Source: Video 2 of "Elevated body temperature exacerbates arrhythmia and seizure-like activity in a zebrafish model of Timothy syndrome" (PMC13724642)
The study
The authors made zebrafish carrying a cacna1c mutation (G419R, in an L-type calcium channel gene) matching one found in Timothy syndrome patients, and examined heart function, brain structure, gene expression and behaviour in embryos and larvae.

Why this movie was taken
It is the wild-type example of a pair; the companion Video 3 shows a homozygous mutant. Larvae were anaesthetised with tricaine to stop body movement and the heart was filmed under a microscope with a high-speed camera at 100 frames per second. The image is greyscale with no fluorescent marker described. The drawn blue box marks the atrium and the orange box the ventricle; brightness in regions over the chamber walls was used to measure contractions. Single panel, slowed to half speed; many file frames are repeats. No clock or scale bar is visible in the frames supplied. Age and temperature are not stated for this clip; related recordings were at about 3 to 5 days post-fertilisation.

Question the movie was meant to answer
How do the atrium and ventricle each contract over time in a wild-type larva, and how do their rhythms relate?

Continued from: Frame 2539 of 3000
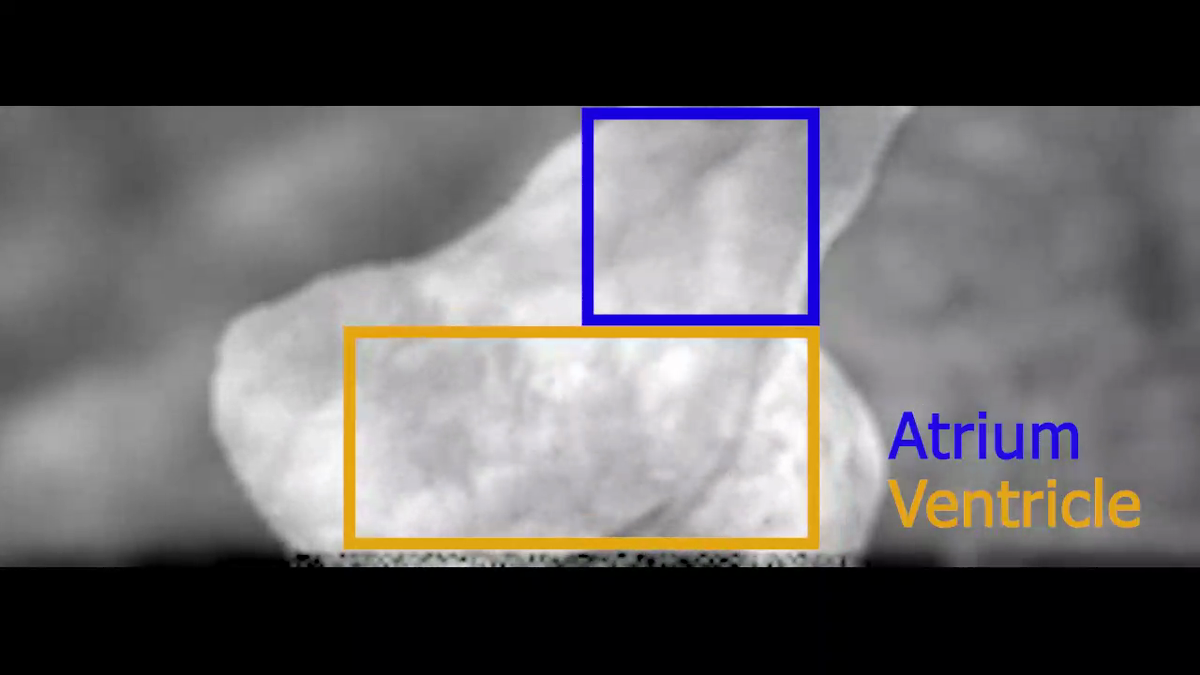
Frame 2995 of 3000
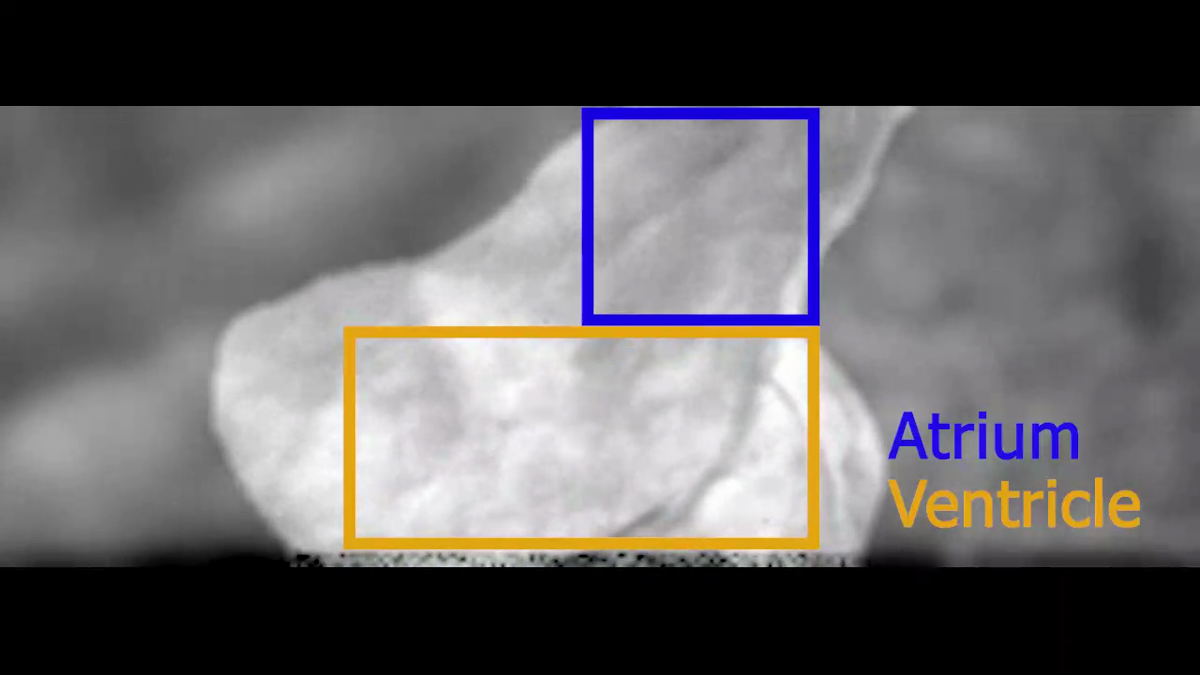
The heart ends the clip, about 13 beats later, still coupling each atrial emptying to a ventricular filling and ejection. If blood causes the darkening, this cycle traces its route: grey gathers in the ventricle beside the atrium, then lies deeper in the chamber as the atrium pales and the junction brightens, and tissue beyond the far end darkens slightly as the ventricle clears. The atrium is already darkening again before that clearing, which takes about nine file frames (90 ms or less). The ventricle then stays pale for ten or more file frames while the atrium remains dark. Ventricular cardiomyocytes probably shorten quickly and then stay contracted briefly, as a calcium-sustained plateau would allow, though no electrical signal is recorded.

Grey is now reappearing beside the atrium as the atrium's far end begins to pale, so the next atrial contraction is probably under way. It is slightly less developed than 36 frames ago, which fits beats now lasting about 35 to 36 file frames. Every beat since the last note fits one-to-one, atrium-first conduction.

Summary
The wild-type heart works as two pumps in series. From other work, venous-pole pacemaker cells excite the atrium, conduction pauses at the atrioventricular canal, and the ventricle then contracts (PMC7914448), with L-type calcium current sustaining each contraction. The unlabelled tissue darkens in an order that follows the expected path of blood. The atrium fills slowly from its far end, then empties as a wave: its near end pales about 5 file frames after its far end (50 ms or less). Grey deepens in the ventricle beside the atrium, spreads through the chamber, and clears within about 90 ms or less. Tissue beyond the far end, probably the outflow tract, darkens briefly as it clears.

The clip holds about 86 beats. The interval averages 34.9 file frames (at most about 350 ms, or at least about 172 beats per minute) and varies by about 2%. It lengthens gradually from about 34.5 to 35.5. The bright outer outline is a lightened area added to the image, so it reports neither chamber size nor swelling.

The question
Largely answered. The atrium has a short pale phase and a long dark one; the ventricle is pale for roughly half the cycle. Each of the 84 complete atrial intervals contains one ventricular cycle, so coupling is one-to-one and atrium-first throughout. Ventricular clearing trails atrial paling by 13.9 ± 0.8 file frames (140 ms or less), about two fifths of the cycle. In the mutant companion clip, 68 atrial emptyings accompany only 34 ventricular cycles, a two-to-one pattern, so a missed ventricular beat would have shown here too.

Brightness mixes blood content with wall movement, and the lag includes filling and shortening, so electrical delay is unmeasured. Rates are limits because repeated file frames hide the exact time base.

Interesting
The atrium empties from its far end toward the canal in every measured beat. A contraction wave spreading from the inflow pacemaker would do this, as excitation does in other zebrafish hearts (PMC8558220). I am confident of the order, less of its electrical basis; fast calcium or voltage imaging would test it, ideally also in mutants.

Grey beside the canal builds slowly while the whole atrium is dark, then deepens sharply as the far atrium begins to pale. The sharp step is probably atrial contraction. The slow step could be passive ventricular filling, or simply the atrium and canal filling together where they overlap the ventricle. Tracking labelled red cells and the valve would separate these.

The beat slows by about 3% over the clip while chamber swings stay similar in size. Deepening anaesthesia or cooling is possible, but one larva cannot distinguish them; confidence in a cause is low. The gradual darkening of the far atrial line is mostly a fall in brightness across the whole image, so it is not evidence of retained blood. Longer recordings at several tricaine doses and fixed temperature would help.

